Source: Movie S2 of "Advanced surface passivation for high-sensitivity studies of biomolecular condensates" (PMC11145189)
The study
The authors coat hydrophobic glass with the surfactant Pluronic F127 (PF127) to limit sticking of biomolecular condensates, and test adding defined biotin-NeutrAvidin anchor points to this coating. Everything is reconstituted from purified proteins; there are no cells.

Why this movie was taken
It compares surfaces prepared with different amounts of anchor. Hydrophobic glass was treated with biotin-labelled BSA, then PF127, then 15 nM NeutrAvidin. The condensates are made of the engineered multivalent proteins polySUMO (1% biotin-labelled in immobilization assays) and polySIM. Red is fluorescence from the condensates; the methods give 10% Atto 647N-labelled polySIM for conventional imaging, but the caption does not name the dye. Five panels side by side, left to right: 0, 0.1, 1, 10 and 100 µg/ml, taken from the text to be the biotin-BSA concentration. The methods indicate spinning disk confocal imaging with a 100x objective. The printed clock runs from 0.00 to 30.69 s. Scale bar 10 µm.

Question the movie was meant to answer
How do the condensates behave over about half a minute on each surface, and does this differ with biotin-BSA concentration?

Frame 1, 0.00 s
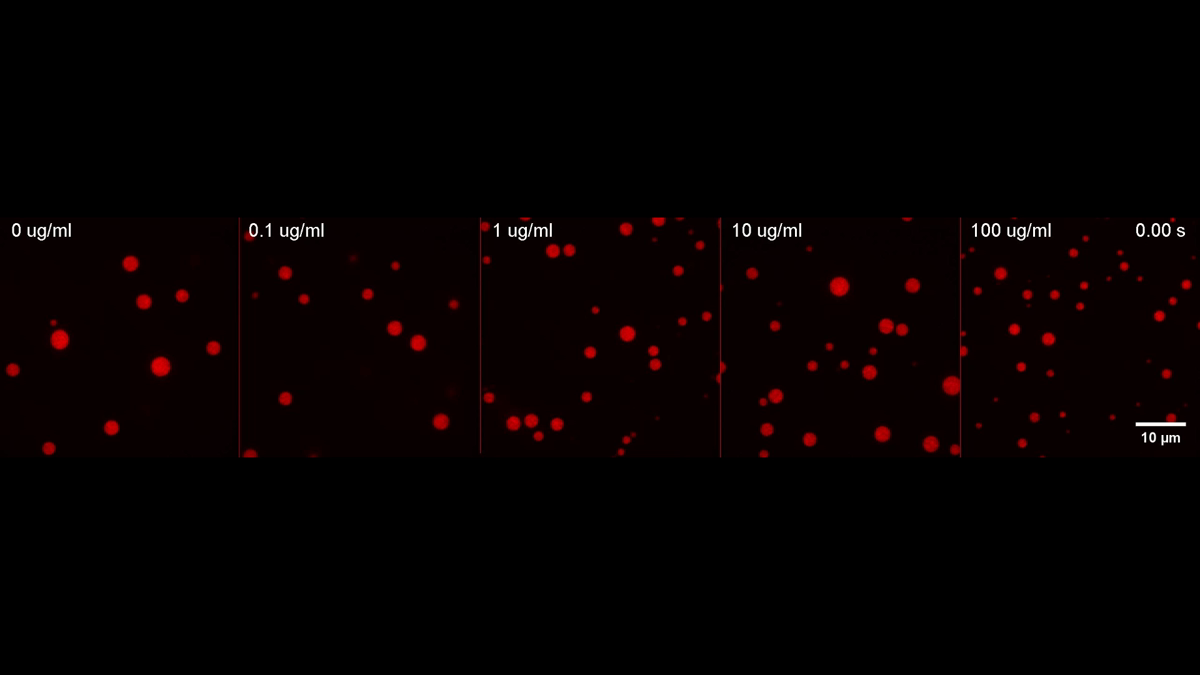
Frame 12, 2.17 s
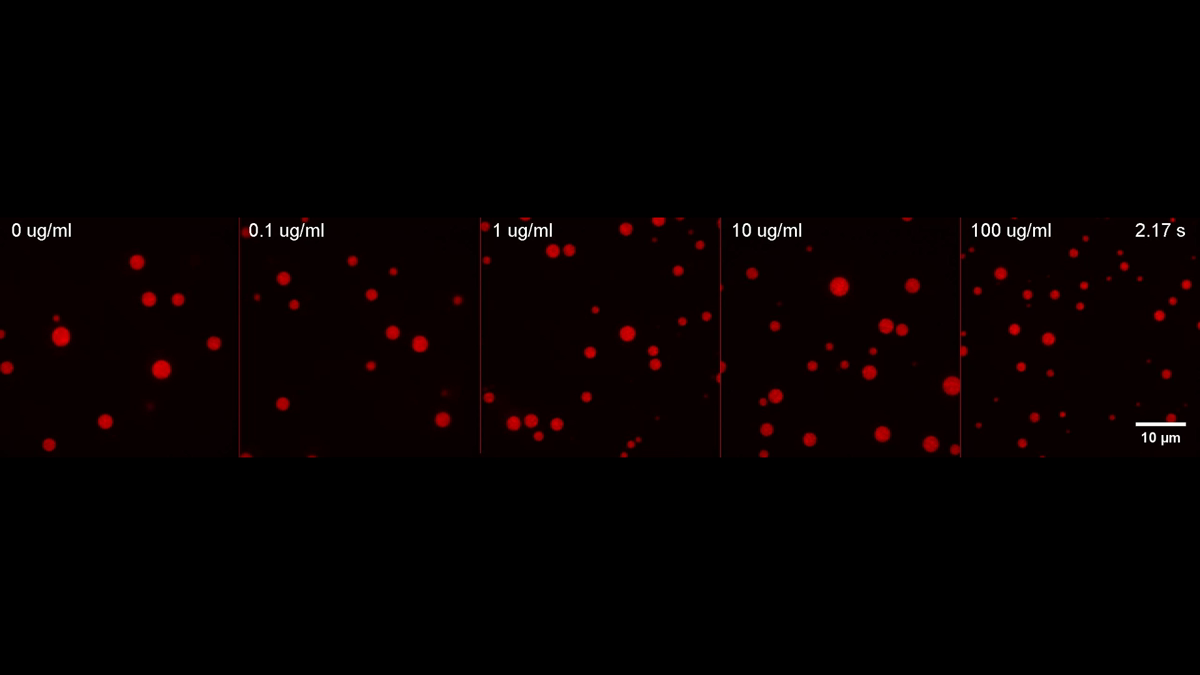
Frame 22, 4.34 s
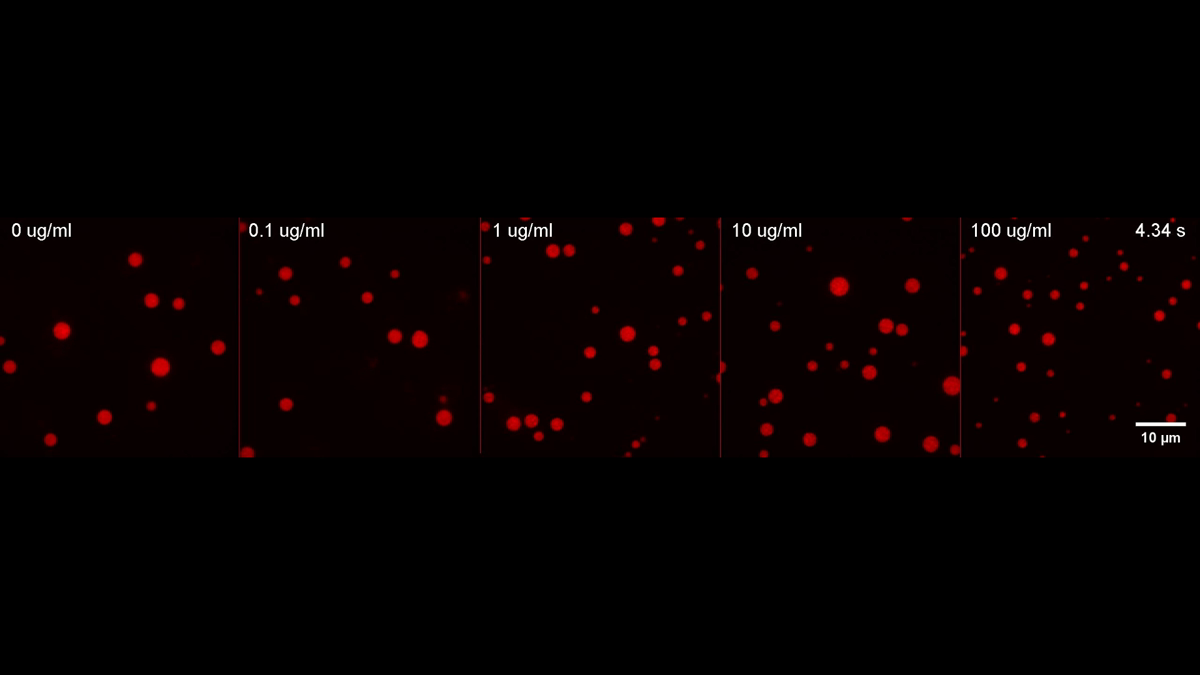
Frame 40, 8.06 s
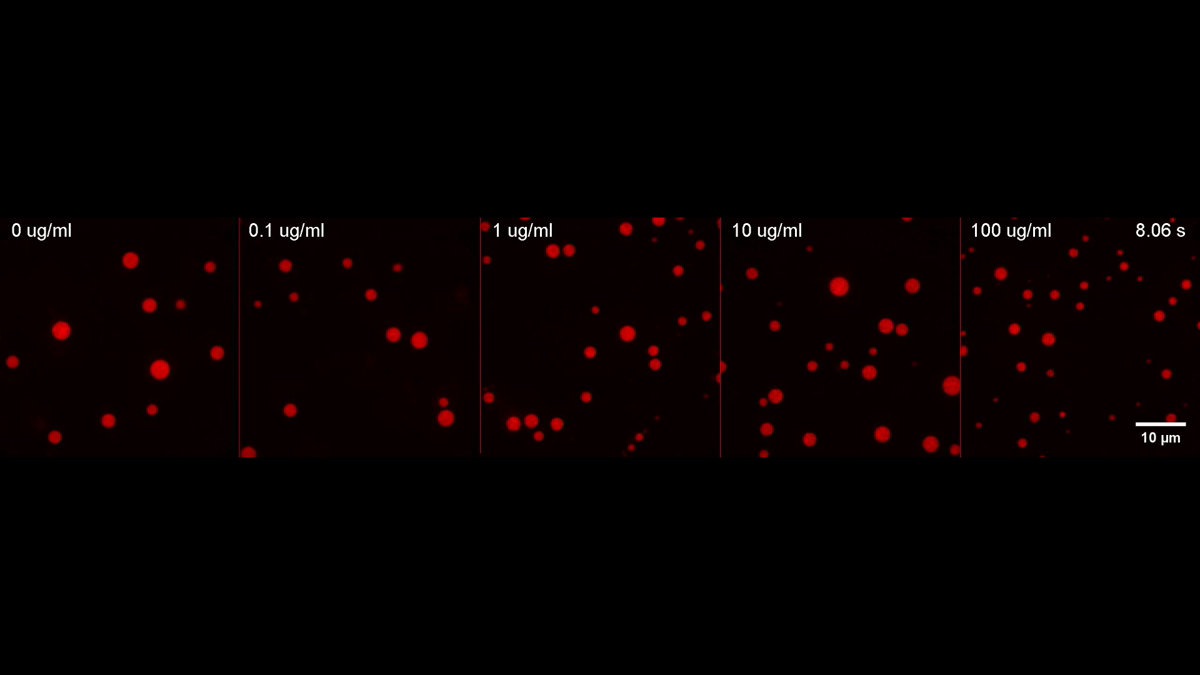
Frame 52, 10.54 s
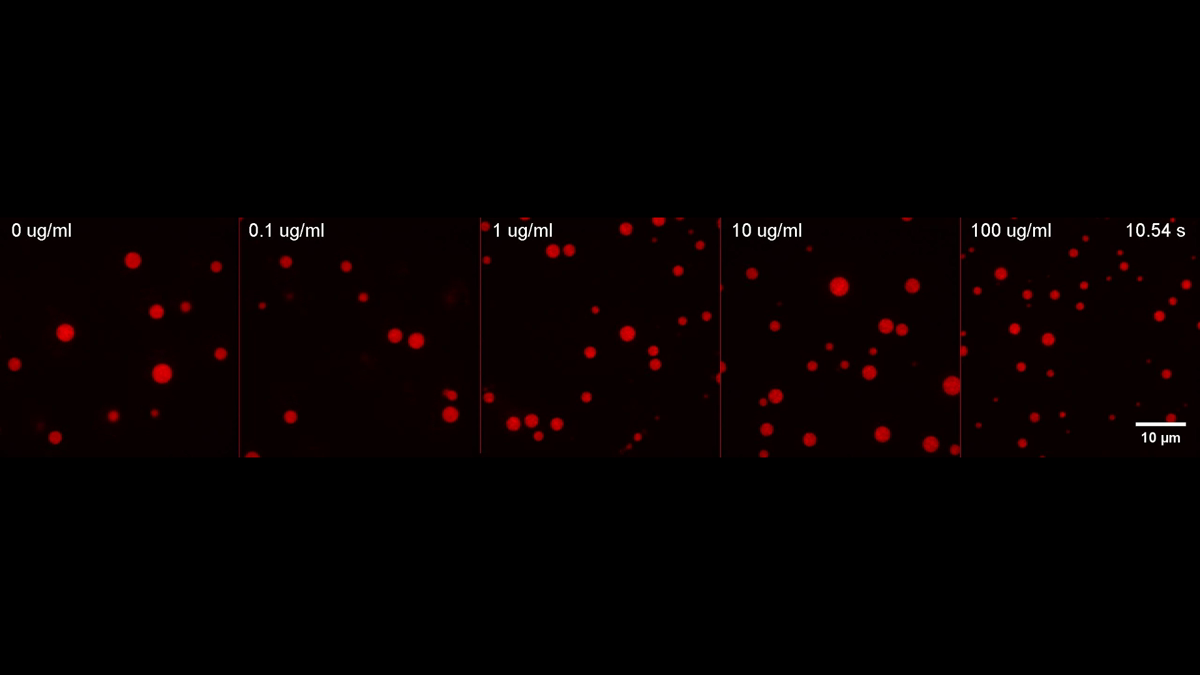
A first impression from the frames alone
A bead-like chain of droplets stays mobile on a surface that arrests single droplets. Seen: several small droplets keep their spacing (about 2.5 µm between the largest two), bend, fade and return together, and shift by a few micrometres over the movie. Nearly every single droplet of similar size around them is still. Known: independent liquid droplets should lose their spacing within seconds and have no mechanical link across micrometre gaps. Inference: an unlabelled or very dim strand (a fibre, a protein aggregate or a stretched polySUMO/polySIM bridge) may carry the droplets. The chain may escape capture because the strand holds them above the anchors or because their biotin is occupied. It could also be debris decorated with condensate.

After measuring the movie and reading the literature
A linked string of droplets keeps moving
In one movie, on a surface that holds almost every protein droplet still, one row of droplets drifts and bends for half a minute while the neighbours that could be measured keep nearly fixed spacings, so they are probably joined, by an unseen fibre or by sticking to each other.

First, the limits. This is one chain in one movie, and the tests that would tell a fibre from droplet-to-droplet sticking cannot be run on it.

The condensates are protein droplets on surfactant-coated glass with sparse biotin anchors. At 1 µg/ml biotin-BSA almost all are held still. The exception lies near the lower edge: the only strong patch in that panel's motion map. Its largest bead travels 4.9 by 2.7 µm. By comparison, 19 of 19 tracks move more than 1 µm at 0 µg/ml, and 23 of 23 at 0.1.

The object is a row of unequal beads that bends and tilts out of focus. Two neighbour spacings could be measured. Main and upper beads stay 1.735 ± 0.029 µm apart for 17.7 s. Main and lower beads stay near 2.6 µm, with a few outliers and a slight late increase. Among free droplets less than 6 µm apart, 0 of 16 windows from 8 pairs were as steady as 0.15 µm; the chain was in 4 of 5. Its fifth window, 0.243, is close to the lowest free value, 0.258. Anchored pairs give a noise level of 0.084 µm. The angle between the first two segments swings by about 50°, so the row bends. These two pairs are therefore very probably linked; the smaller beads were not tested fully.

Two points correct the first reader. The beads fade together only in part, and the large gap contains a small bead that is at times out of focus, so no bridge across empty buffer is needed.

What joins them is inference. The paper's fusion slope, about 11.3 s/µm, extrapolated to this size, predicts merging with a time constant near 16 s, and the spacing does not shrink. A strand that carries separate beads fits best; condensates on microtubules and liquid films on fibres are known to bead. But no strand is visible, and an unfused rotating pair at 0.1 µg/ml shows that droplets can sit together without merging. Sticking without fusing, or debris, remain open.

Why the row was not captured cannot be told. One droplet also moves at 10 µg/ml, so being in a chain is not required.

Fig. 4C of the source plots this track, while its text says droplets at this density were completely arrested; no passage or caption read mentions a chain. The result is modest: one linked moving row, most likely condensates on a contaminating strand.

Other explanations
1. Self-supporting chain of condensates that adhere without fusing (arrested, or cross-linked by leftover NeutrAvidin): about 25%. For: intermediate bead makes neighbours near-touching; 1 unfused rotating dumbbell, 1.52 ± 0.10 µm, n=24 time points. Against: wells are washed after NeutrAvidin and the paper shows droplet fusion.
2. Aggregate or debris holding labelled protein, not liquid: about 15%. For: irregular small beads, tilting. Against: larger members are round and bright like neighbours. Liquidity untested.
3. Liquid necklace caught while coalescing: about 3%. Against: steady spacing.
4. Chance or hydrodynamic co-motion, or stage drift: about 2%. Against: 0 of 16 close free windows as steady; neighbours still. The control has only 8 pairs.
5. Single slack DNA tether: unlikely; it should let spacing fluctuate (inference) and no DNA is listed in the mix.
Why the row was not captured: cannot tell. Beads held above anchors, too few contacts at about 11 anchors per 100 µm², and recent arrival all fit. One mobile droplet at 10 µg/ml shows that a chain is not required. The proposals that the strand lifts the beads or that their biotin is occupied are untested.

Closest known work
Nearest opened: PMC6959270 (keyword passages): TPX2 coats microtubules and beads up into condensates along them, possibly by Rayleigh instability. Same: condensates strung along a filament. Differs: known, specific filament. Left as new here: one unexplained moving row in polySUMO/polySIM, with two spacings measured.
PMC11145189 (source, opened): plots the moving track, no chain described. PMC10888978 (preprint, keyword passages): same claim of complete arrest.
PMC4490368 (one passage): liquid films on fibres break into droplets.
PMC8924231 (keyword passages): simulated condensates arrested in partly fused shapes; supports the adhesion rival. PMC7360371 (keyword passages): simulated arrested multi-droplet states.
PMC12262706 (keyword passages): tethering stops whole-droplet motion of FUS condensates; no chain in what I read. PMC10586374 (keyword passages): super-repellent surface; no chain in what I read.
PMC13308056 (abstract only): condensates bundle microtubules by capillary forces.

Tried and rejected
Duplicate frames removed: one in three is a repeat. Drift: rejected, neighbours still. Visible dim bridge: not accepted. The first control mixed distant pairs and overlapping windows; a close-pair control without overlap was added, small but agreeing. Main-upper centroid SD of 0.13 µm was larger than the two-blob fit's 0.03; likely blob overlap. Dumbbell: first attempt SD 0.44 µm mixed in false peaks; refit 0.10 on chosen frame ranges. Partial capture at the end: main bead SD 0.13 x 0.16 µm in the last 4 s, but its SD was also 0.16 µm in x in an earlier window, so not claimed. Bending stiffness: too few independent shapes.

